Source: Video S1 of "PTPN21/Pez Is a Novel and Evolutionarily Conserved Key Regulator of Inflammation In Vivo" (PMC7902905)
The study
The authors use live imaging and genetics in Drosophila embryos, and also zebrafish larvae, to study Pez, a PTP-type phosphatase with a FERM domain, in immune cells, both in normal development and after tissue damage.

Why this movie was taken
It films macrophages during their developmental dispersal in unwounded embryos, from embryonic stage 12 to late stage 14. All macrophages carry cytosolic GFP, shown in greyscale; GFP-negative round areas inside cell bodies are vacuoles, which the paper uses to identify engulfed apoptotic corpses. Three panels, as labelled in the frames: control (left), Pez CB, a roughly 6 kb insertion in the Pez gene (middle), and Pez 2, a 3,083 bp deletion (right). The published legend gives the two mutants in the opposite order; the frame labels are followed here. Spinning-disc confocal imaging, one frame every 30 s; the printed clock runs from 00:00 to 120:00 (min:s). Scale bar 20 µm.

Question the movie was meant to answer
How do macrophages move and distribute themselves during development in control embryos and in the two Pez mutants?

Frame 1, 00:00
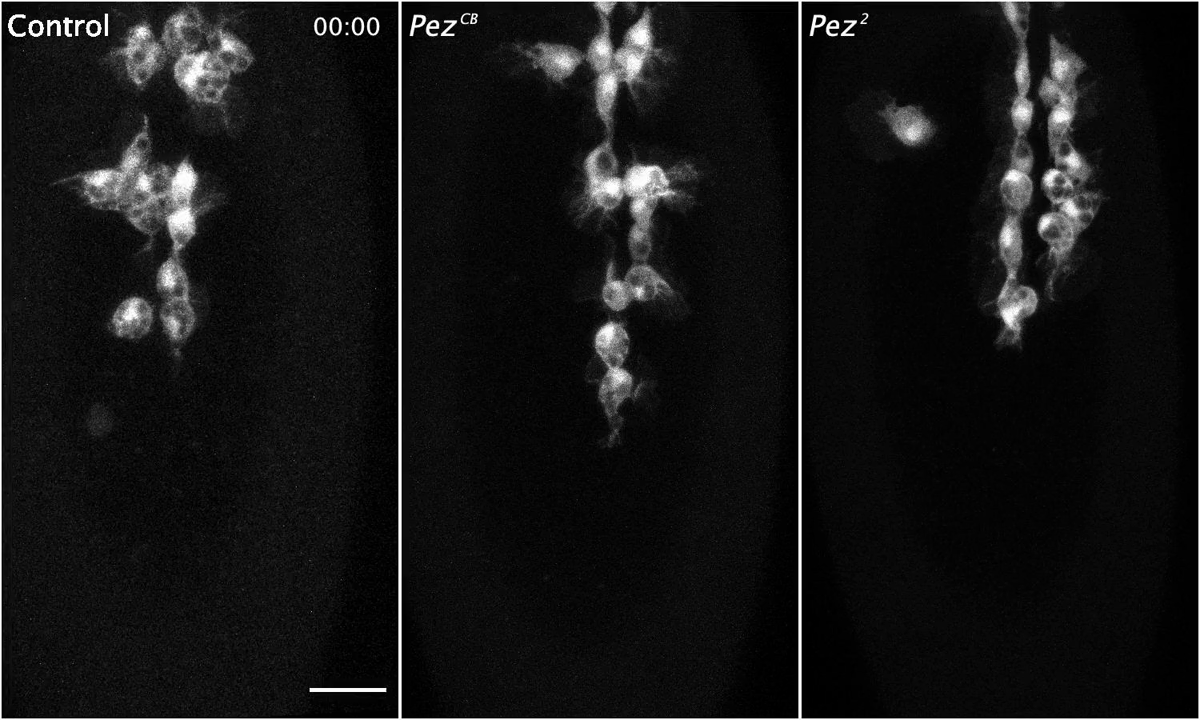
Drosophila embryonic macrophages (hemocytes) arise in the head mesoderm and crawl through the embryo on actin-rich lamellipodia and filopodia. From other work, Pvf growth factors along the developing nerve cord guide them through their receptor Pvr. Space opening between nerve cord and epidermis gives them a path, and contact inhibition later helps to space them out. On the way they engulf apoptotic cells, clearing debris from the developing nervous system. The experiment asks whether this dispersal needs Pez, a phosphatase whose FERM domain could place it near the membrane and cortical actin.

Dispersal is under way but incomplete in all three embryos. The macrophages sit mainly along what is probably the ventral midline, in files and clusters joined by narrow contacts, while the flanks and the territory ahead are almost empty. Lead cells extend thin protrusions into that territory, which suggests advance away from the head. Control cells are partly clustered, Pez CB cells form a branching chain, and Pez 2 cells form two parallel files with one isolated, broadly spread cell to the side. GFP-free vacuoles in all three suggest that corpse uptake has already begun. Both mutants therefore have macrophages that reached the midline and make protrusions; the differing layouts could simply reflect embryo variation or slight differences in stage.

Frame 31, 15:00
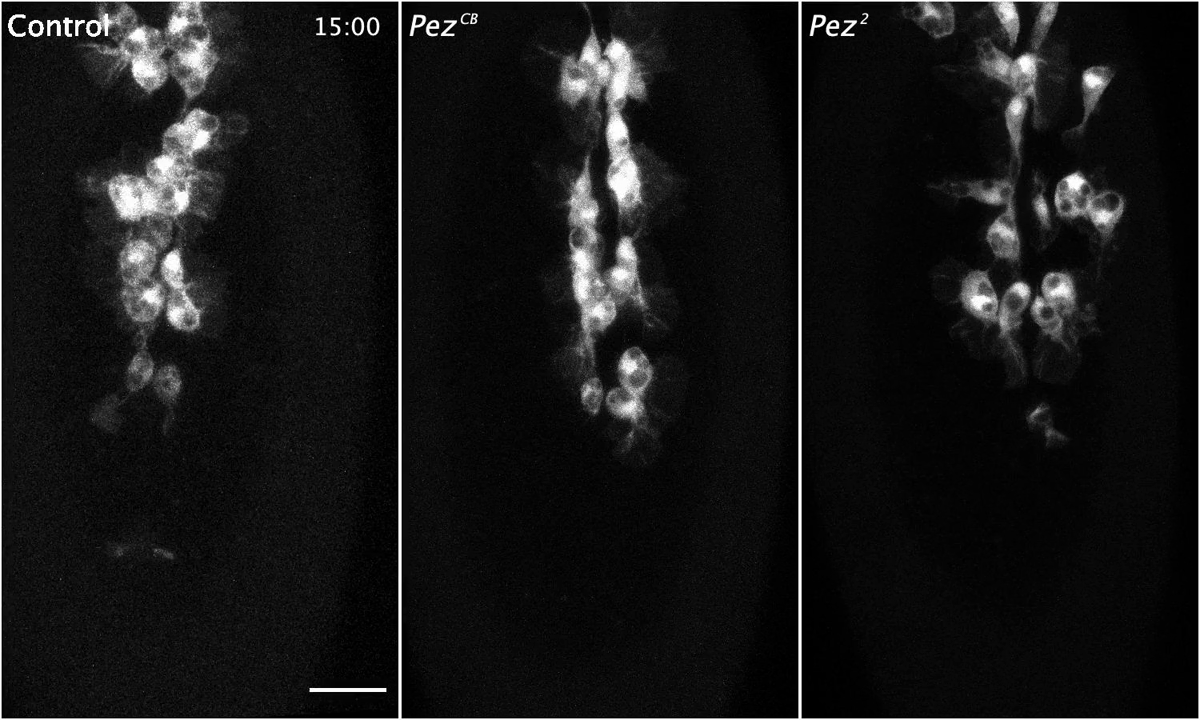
Macrophages in all three embryos close up along the midline, followers streaming along their files while most leaders gain much less. Control clusters and the Pez CB chain resolve into two side-by-side files within about 5 minutes, much as Pez 2 began. This strengthens the view that the starting differences reflected stage or embryo variation. The two files probably follow tracks beside the nerve cord, held in a narrow corridor.

The control leader advances about 15 µm, the Pez CB leader about 8 µm and the Pez 2 front almost nothing. Followers in both mutants, however, crawl about 20 µm along their files, more than 1 µm a minute, and one Pez 2 follower takes the front position as the former leader turns aside. Pez 2 cells also loosen from about 7:30, some moving sideways, and the isolated cell leaves the view. Faint cells ahead of the control and Pez 2 groups may be rising into the focal plane or belong to a tail-derived population, so they do not prove forward migration.

Broad lamellipodia fan outward in all genotypes, and vacuoles persist. Protrusion and motility therefore clearly do not require normal Pez, though this cannot exclude subtler effects on speed or spacing.

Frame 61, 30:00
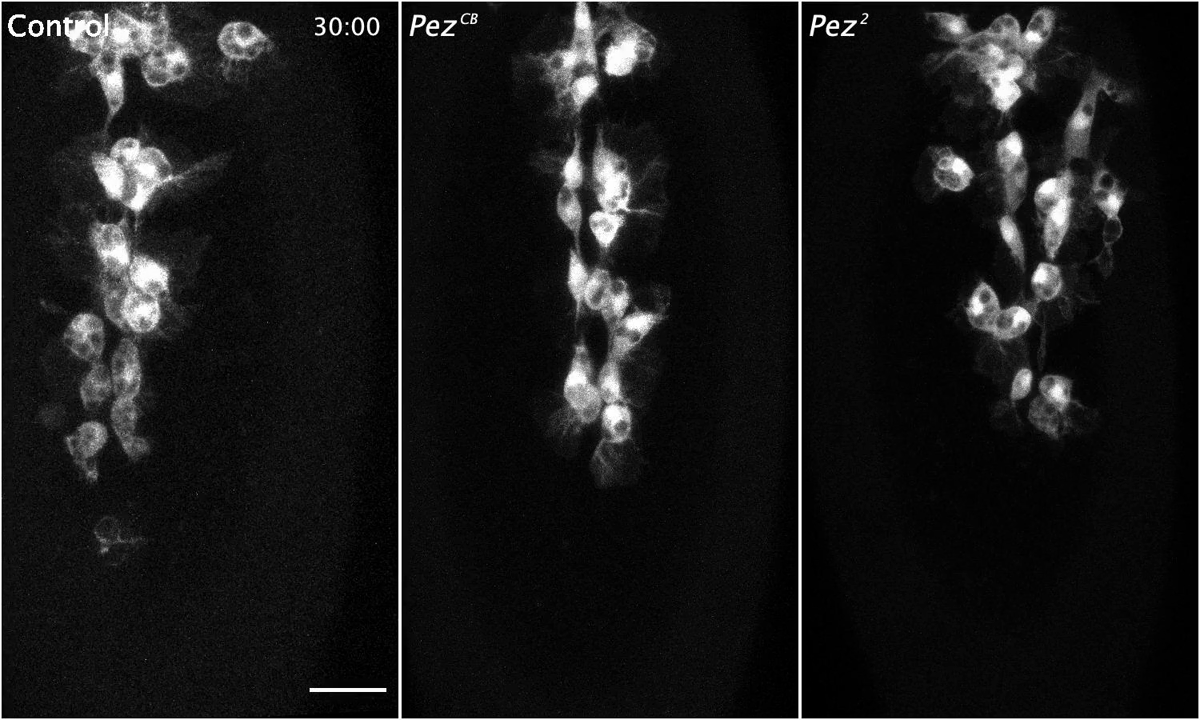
Macrophages now advance along the midline while testing the sideways routes they will need for later spreading. The control lead cell bodies move about 15 µm away from the head, closing on the faint cell ahead, which barely moves. In Pez 2, a leading pair covers roughly 20 µm, mostly after 20:00, and reaches the position of the small faint lead cell. The Pez 2 front itself therefore gains little, but its followers are catching up. The Pez CB front gains only about 5 µm, too little to call a defect from one embryo.

Sideways movement begins toward the head: a control cell leaves the midline by 30:00, and vacuolated Pez 2 cells sit off to both sides. Pez CB cells reach outward at 22:30–27:30 but are back in a compact group by 30:00. Control clusters meanwhile extend protrusions sideways, perhaps probing the space they will spread into; in other work, macrophages later move from the midline to the edges of the nerve cord as Pvf falls there (PMC4194352). Multi-vacuole control and Pez 2 cells still move or protrude, so corpse load is not immobilising them.

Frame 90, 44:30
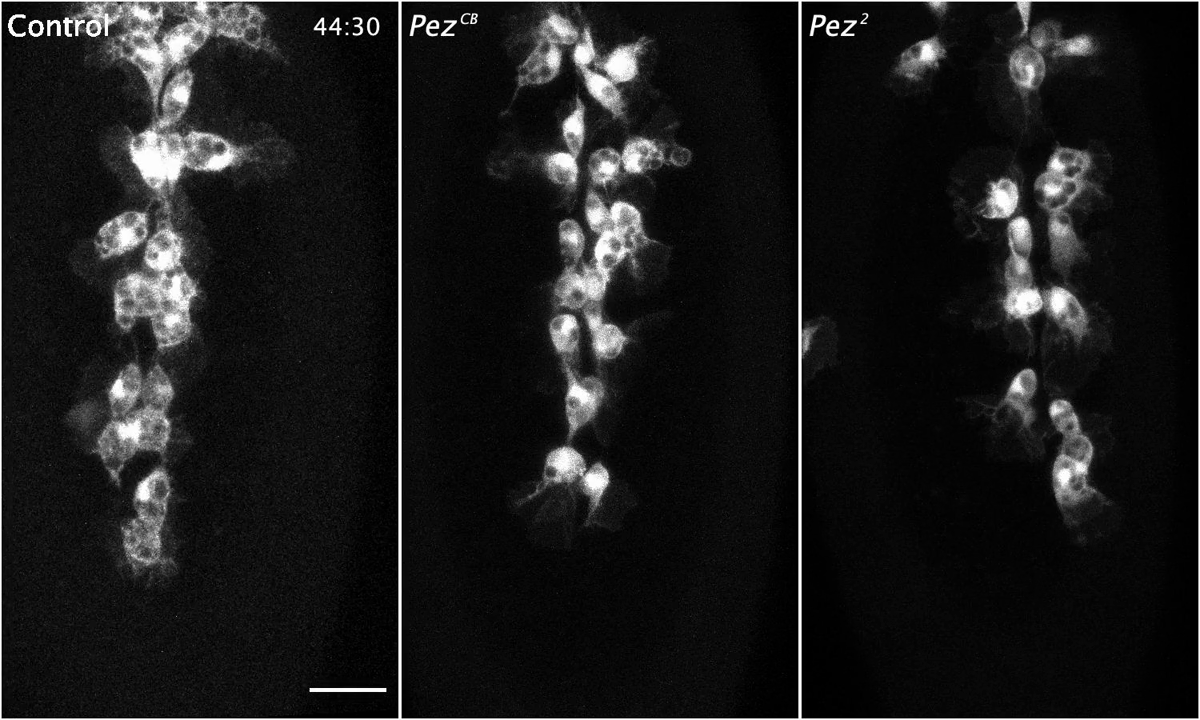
The macrophages still favour the midline: they sample the flanks but do not yet settle there. In control, cells step out on both sides from about 35:00, trailing or extending thin processes. The right-hand one is back in its cluster by 42:00, and another nearer the head separates at 40:30 only to touch its cluster again by 43:00. A vacuolated Pez CB cell makes a similar round trip, and the Pez 2 cells noted beside the midline are no longer out on the flanks by about 40:00. The lateral routes are therefore reachable, but midline cues, probably Pvf, or incompletely opened channels seem to keep drawing cells back.

Forward migration continues in both mutants. Pez CB lead bodies advance roughly 15 µm behind broad lamellipodia and Pez 2 leaders about 20 µm, so Pez CB's earlier slow stretch was not a lasting stall. The control front gains only about 5 µm. Its faint lead cell becomes bright and vacuolated with a second cell behind it, so focus may contribute. Neither mutant shows a clear dispersal defect so far.

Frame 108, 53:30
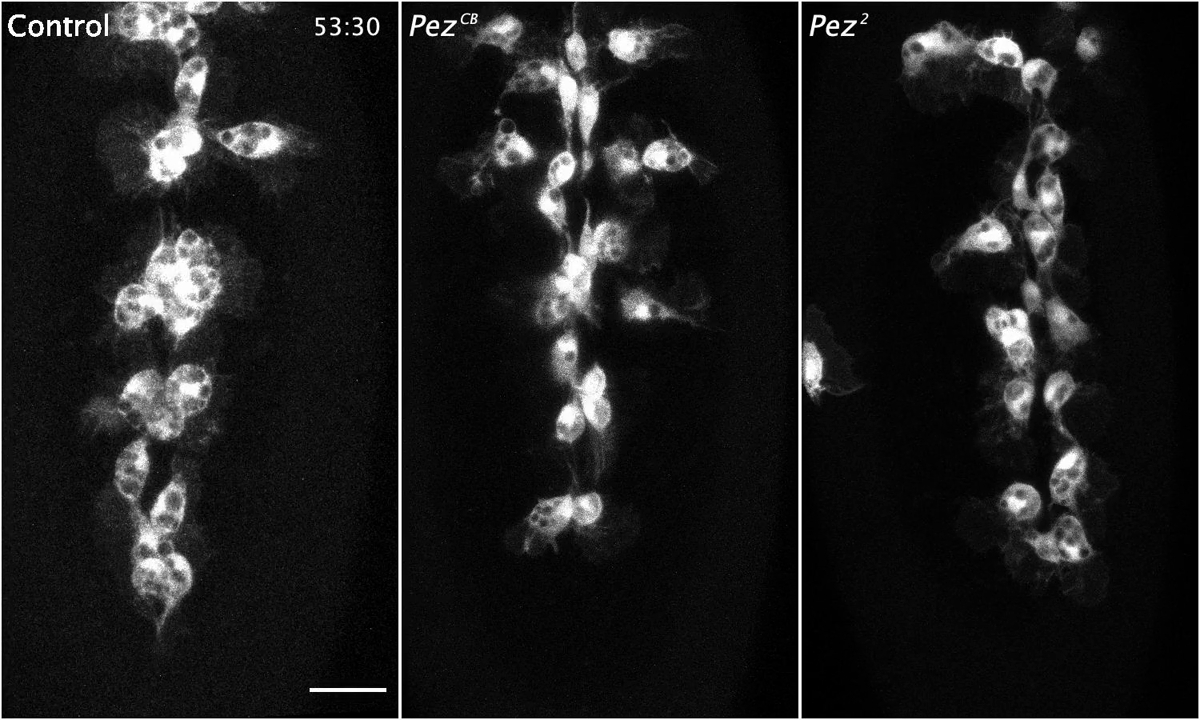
Macrophages begin to hold positions on the flanks instead of being drawn straight back, while the midline column keeps advancing. In control, one vacuolated cell separates by about 46:00 and is still out at 53:30, polarised away from the midline. Pez CB does this most: cells leave on both sides at the same body level, and another exits farther from the head after about 50:30. The paired exits fit segmental channels opening on both sides. Pez 2 sends a cell out later, so Pez is not needed to enter these routes; Pez CB's lead could be slight age variation.

Control cells instead gather into compact, spaced clusters, though these are not fixed: one vacuolated cell leaves a cluster and joins the next one away from the head within about 5 minutes. The fronts gain roughly 10 µm in control and Pez CB and 15–20 µm in Pez 2. A Pez CB leader stretches sideways around 47:30–50:30, then returns beside its partner, so midline attraction probably persists.

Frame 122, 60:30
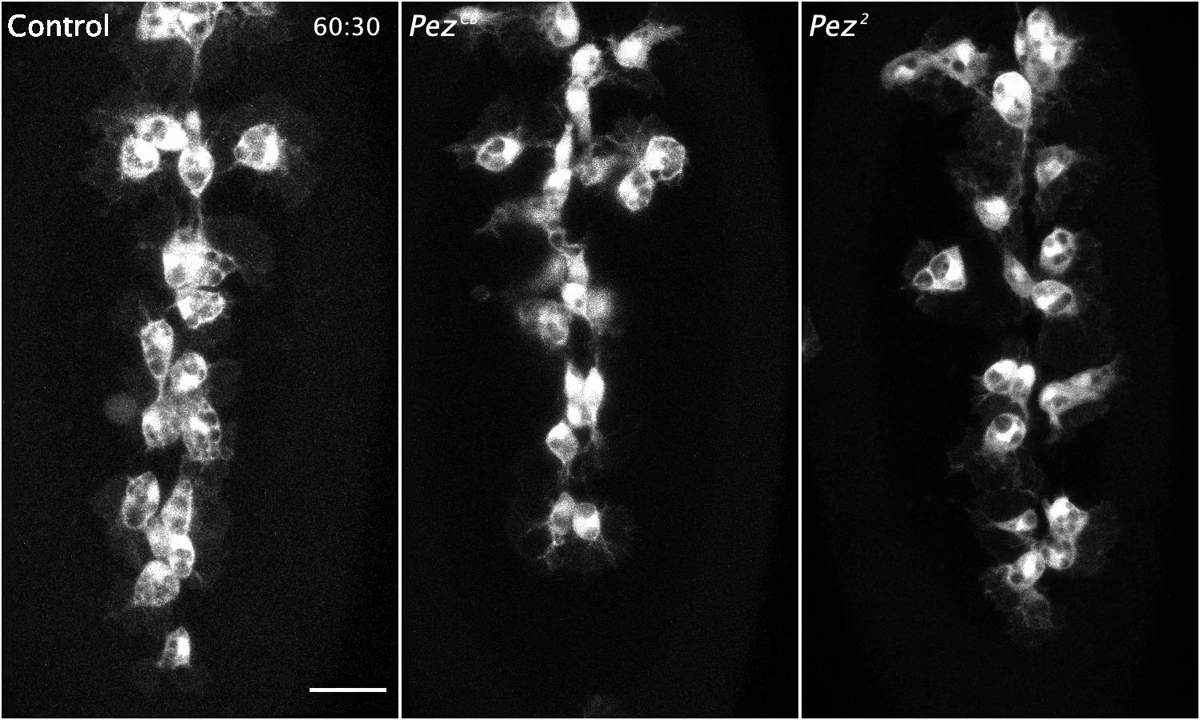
The macrophages shift from clustering towards spacing out along the midline, and their hold on the flanks is still provisional. In control, a leader leaves the front cluster by 56:00 and ends about 15 µm ahead, most of that gained by 57:00. The large cluster behind loosens as cells move away from the head, leaving a more continuous column. Contact inhibition could drive this, though no clear collision-and-repulsion is seen.

The control flank cell touches a midline neighbour again at about 55:30–56:30, then edges about 5 µm outwards, while other cells settle opposite it. Pez CB keeps its paired exits near the head, but its later leaver withdraws by about 58:00 and its front gains almost nothing. The Pez 2 front gains roughly 8 µm. One vacuolated Pez 2 cell moves about 14 µm outwards and away from the head; a GFP-lined hollow at its outer edge becomes a vacuole beside its body, possibly corpse uptake. Another stretches outwards on the opposite side, so this mutant's lateral migration continues. An isolated Pez 2 cell enters from the side with protrusions facing the midline, then leaves again.

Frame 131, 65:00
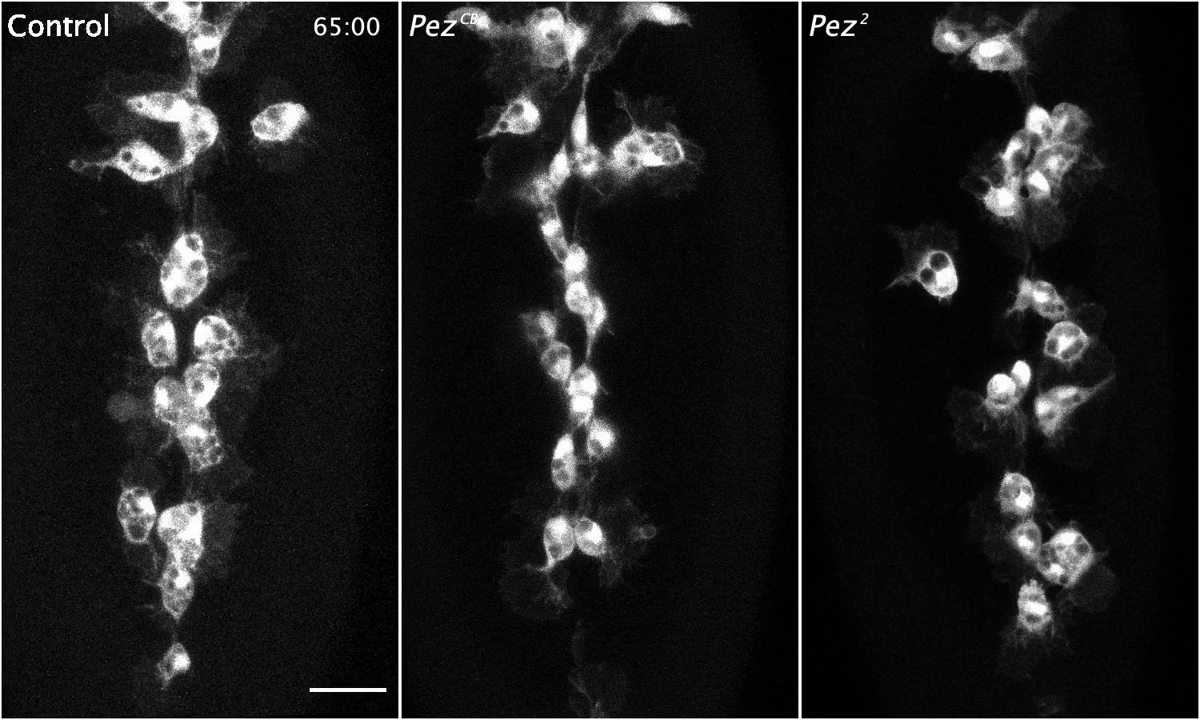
The macrophages keep streaming away from the head in small relays, and the flank positions are becoming steadier. Pez 2 shows this best: a cell leaves its cluster and advances about 15 µm to join the front group, two midline cells behind it move roughly 12 µm, and followers nearer the head crowd in behind, forming a new cluster by about 63:00. The Pez 2 front gains about 10 µm, the Pez CB front about 5 µm and the control front about 3 µm. Pez CB cells also fill the gaps behind their leaders, making a more continuous chain.

In control, a flank cell lies against a midline neighbour around 63:00, then moves outwards by 65:00. This would fit contact repulsion, but one encounter is weak evidence. Another control cell extends a thin process outwards, and the two-vacuole Pez 2 flank cell holds its place behind an outward lamellipodium. Ahead of Pez CB's leaders, a faint cell with processes reaching headward appears, possibly from the tail-derived population.

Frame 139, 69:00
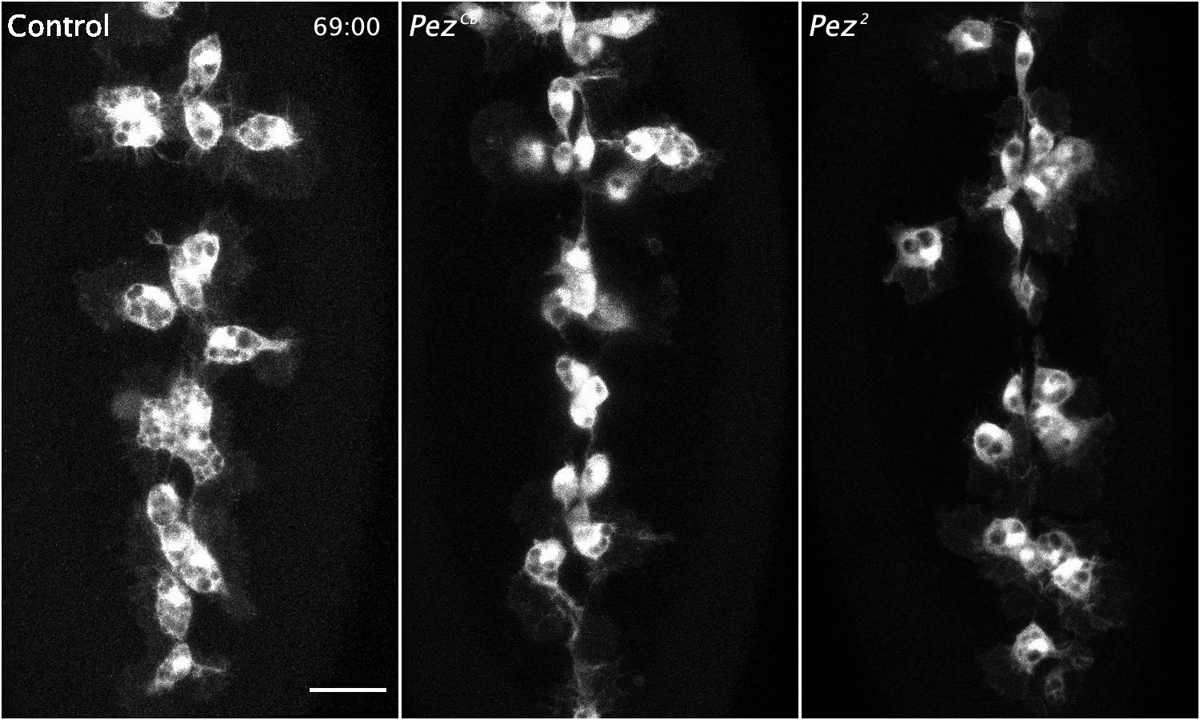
The macrophages are regrouping into spaced clusters along the midline in all three embryos, probably at repeated body levels where side channels open. Control cells show this best. At a second level farther from the head, one vacuolated cell pulls out of the column behind an outward process while its opposite neighbour shifts out on the other side. The Pez CB chain breaks into compact groups, and Pez 2 followers advance about 12 µm to gather in a four-cell group, leaving a gap behind them.

Flank positions are less steady than I suggested: one Pez CB cell near the head returns to the midline, while blurred cells appear beside it, perhaps leaving at another depth. The Pez 2 flank cell drifts about 9 µm outward and headward.

The Pez 2 front gains roughly 11 µm, the Pez CB leader about 6, and control almost nothing. Pez CB leader processes now seem to touch those of the brightening cell ahead, supporting a meeting with tail-derived macrophages.

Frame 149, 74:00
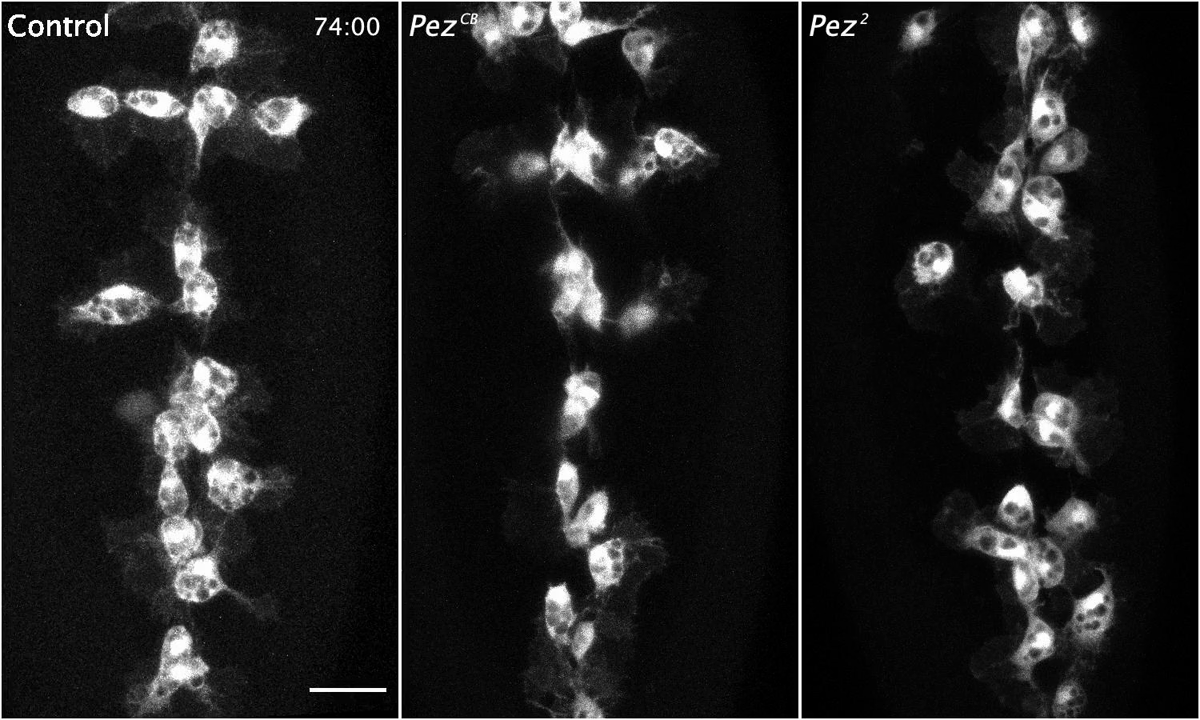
The macrophages are sorting into those that leave the midline and those that rejoin the column. In control, the headmost flank cluster separates, its outer cell shifting outward to give a row of cells across the body. At the second level, one vacuolated cell polarises and moves about 9 µm out, while its opposite neighbour retracts its outward process and falls back into the cluster by 74:00. A lateral process is therefore only a probe, and midline attraction probably still competes with the side routes.

Both mutants also spread sideways: a blurred Pez CB cell leaves at a second level behind branching processes, and a Pez 2 cell near the head moves about 13 µm outward.

The Pez 2 relay continues as two cells leave the four-cell group and advance roughly 20 µm into the front cluster, while the front itself holds. One Pez CB leader gains about 13 µm, ending beside a small cell that appeared where processes had met, either tail-derived or rising into focus. The control front barely moves; its follower catches up.

